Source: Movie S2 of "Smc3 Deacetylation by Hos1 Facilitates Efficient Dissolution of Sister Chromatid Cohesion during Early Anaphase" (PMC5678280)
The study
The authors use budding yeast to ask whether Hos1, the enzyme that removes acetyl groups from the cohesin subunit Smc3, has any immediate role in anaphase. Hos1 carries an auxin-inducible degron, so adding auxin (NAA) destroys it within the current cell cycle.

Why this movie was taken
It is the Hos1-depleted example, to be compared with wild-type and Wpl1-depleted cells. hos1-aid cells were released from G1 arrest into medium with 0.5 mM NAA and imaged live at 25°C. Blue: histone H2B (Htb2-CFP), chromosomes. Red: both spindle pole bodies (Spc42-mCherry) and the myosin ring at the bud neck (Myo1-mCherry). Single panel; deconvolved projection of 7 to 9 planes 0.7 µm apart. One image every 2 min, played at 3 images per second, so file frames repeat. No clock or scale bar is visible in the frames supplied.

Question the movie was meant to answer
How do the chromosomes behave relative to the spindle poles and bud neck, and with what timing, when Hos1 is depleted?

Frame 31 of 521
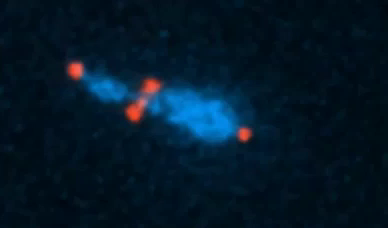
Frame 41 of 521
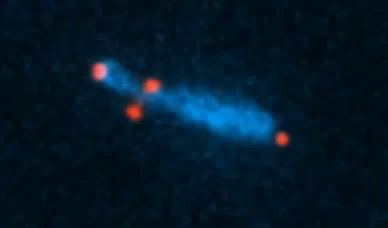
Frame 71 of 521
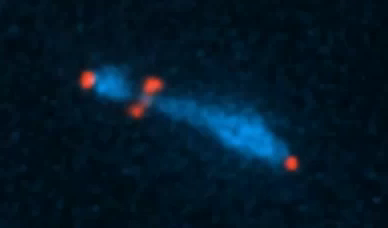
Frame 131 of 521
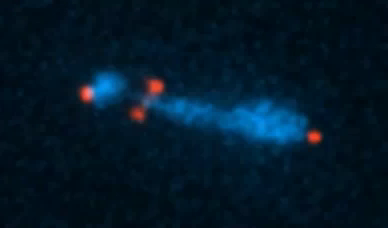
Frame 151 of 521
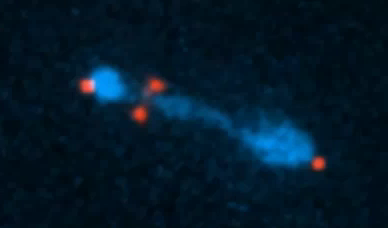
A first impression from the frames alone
Poles separate early, but the genome follows about half an hour late and in bursts. Seen: the bud pole is far into the bud by frame 31, yet most Htb2 signal stays in the mother as a stretched band until about frame 140. The bud mass then grows clearly by frame 151, again by frame 191, and nearly reaches half by frame 231, with the last visible strand recoiling around frames 253-268. Earlier notes put neck clearance about 30 min later than in a likely wild-type cell. Established: separase cleaves Scc1 at anaphase onset, and Hos1 deacetylates Smc3 afterwards. Inference: some cohesion outlives the start of anaphase when Smc3 stays acetylated, so Hos1 acts within anaphase and not only in recycling cohesin for the next cycle. The arms would then free slowly and unevenly rather than being blocked. Catenation or poor compaction could look the same.

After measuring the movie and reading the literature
One Hos1-depleted yeast cell divides its chromosomes late
In the one yeast cell filmed without Hos1, the spindle poles moved apart early, but the bud's share of the chromosomes stalled at about 40% of its final value for roughly 20 minutes before rising to equality; the delay itself is the source paper's main result.

First, what could not be tested: the movie has no cohesin or acetylation signal, there is one Hos1-depleted histone cell, and no rescue can be read from it. So the cause is untested here, and the burst claim, which could be tested, came out against.

Seen: when a yeast cell divides, sister chromosomes should follow their spindle poles into mother and bud. In this one Hos1-depleted cell the poles part first and most chromatin comes late. The file is 53 images, each repeated about ten times. The histone fraction on the bud side of the myosin ring reaches about 0.20 in 6 min, stays near 0.19 until about 26 min, climbs to 0.45 at 42 min and levels at 0.48-0.49. Moving the neck line or threshold keeps the plateau. Neither of two control cells has it; they need 10-12 min from first bud signal to 90% of the final share, against 40 min from pole crossing here. 'About half an hour late' is fair for this cell against that wild-type cell.

One ramp describes the late rise better than three steps; simulated steps would have been recognised in 95% of trials. A thin tail persists to about frame 256 and shortens by 266; recoil is unresolved.

Against a simple reading: the poles also nearly stall while the chromatin stalls, so cause and result cannot be ordered. Control transfer is also fast then slow, and the wild-type slow rate matches this cell's late ramp. By area the rise starts earlier. Faint neck chromatin outlasts the 44 min in the caption.

Only afterwards did I compare with the paper. Its title result is this delay, and Figure 1C uses this kind of cell, with caption times of 22, 44 and 22 min. That acetylated Smc3 lets cohesion outlive Scc1 cleavage is its conclusion, supported by ChIP, acetyl-Smc3 staining, normal Scc1 cleavage and two rescues. hos1 deletion shows only a marginal delay, explained by the authors through weaker metaphase cohesion. Residual cohesion with condensin-driven recoiling was described earlier (PMC2938479). Figures S2-S4 were not seen as images.

What is left is the early fraction, stall and ramp in one cell, not plotted in what I read. I score the finding as a real lag, wrongly called bursts, and already in the source paper.

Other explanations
1. Persistent catenation or poor condensin recoiling. For: strand and recoil-like ending would look the same; PMC2938479 ties condensin recoiling to removing residual cohesion. Against: rescue by non-acetyl or cleavable Smc3. No topoisomerase or condensin test found in what I read. Main cause 0.08; contributor 0.3.

2. Slow spindle elongation as cause, not result. For: in this cell poles nearly stall while chromatin stalls and speed up when it moves; slow phase retarded in the paper (Fig S1D, p<0.0001). Against: rapid phase normal (p=0.19), and poles reach about three quarters of their late distance before chromatin transfer resumes. The order of cause cannot be told from the movie. Main cause 0.15.

3. Cell-to-cell variation unrelated to Hos1. For: one cell; depleted cells span about 12-110 min and a few wild-type cells reach about 60 min (Fig 1C plot). Against: p<0.0001 across cells. For this one cell 0.1.

4. Imaging artefact. Bleaching, neck placement and threshold tested; they do not remove the lag. Under 0.02.

5. Real bursts. Three-step staircase disfavoured; smaller or faster steps unresolved. 0.1.

These are not exclusive.

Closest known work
Nearest: PMC5678280 (opened, source). Same experiment, delay and explanation, with most proposed tests done. Left as new: only the course of bulk histone transfer (early fraction, stall, ramp) in one cell.

PMC2938479 (opened, passages), Renshaw et al 2010: sisters separate gradually from centromere to telomere because residual, partly cohesin-dependent cohesion survives anaphase onset, with stretching and condensin-driven recoiling; sites vary between cells. It predicts a staged course. Differs: single loci, no Hos1 depletion in the passages read.

PMC9586560 (opened for keywords only, a check, no match; abstract): loss or cleavage of cohesin in anaphase.

PMC13718912 and PMC12604858 (not opened; abstracts only): human KDAC8 loss; residual cohesin in late mitosis.

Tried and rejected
Bursts at 151, 191 and 231: against, by ramp-versus-staircase test with simulated positive and negative controls. Bleaching, neck-line position and threshold as causes of the plateau: rejected. Spindle steps driving chromatin steps: no correlation, low power; does not exclude slower coupling. Repeated file frames: one frame taken per 2 min image. Automatic neck-clearance marker (both zones below 8) gave tp26 here and tp11 in both controls, but depends on threshold, so t90 was used.

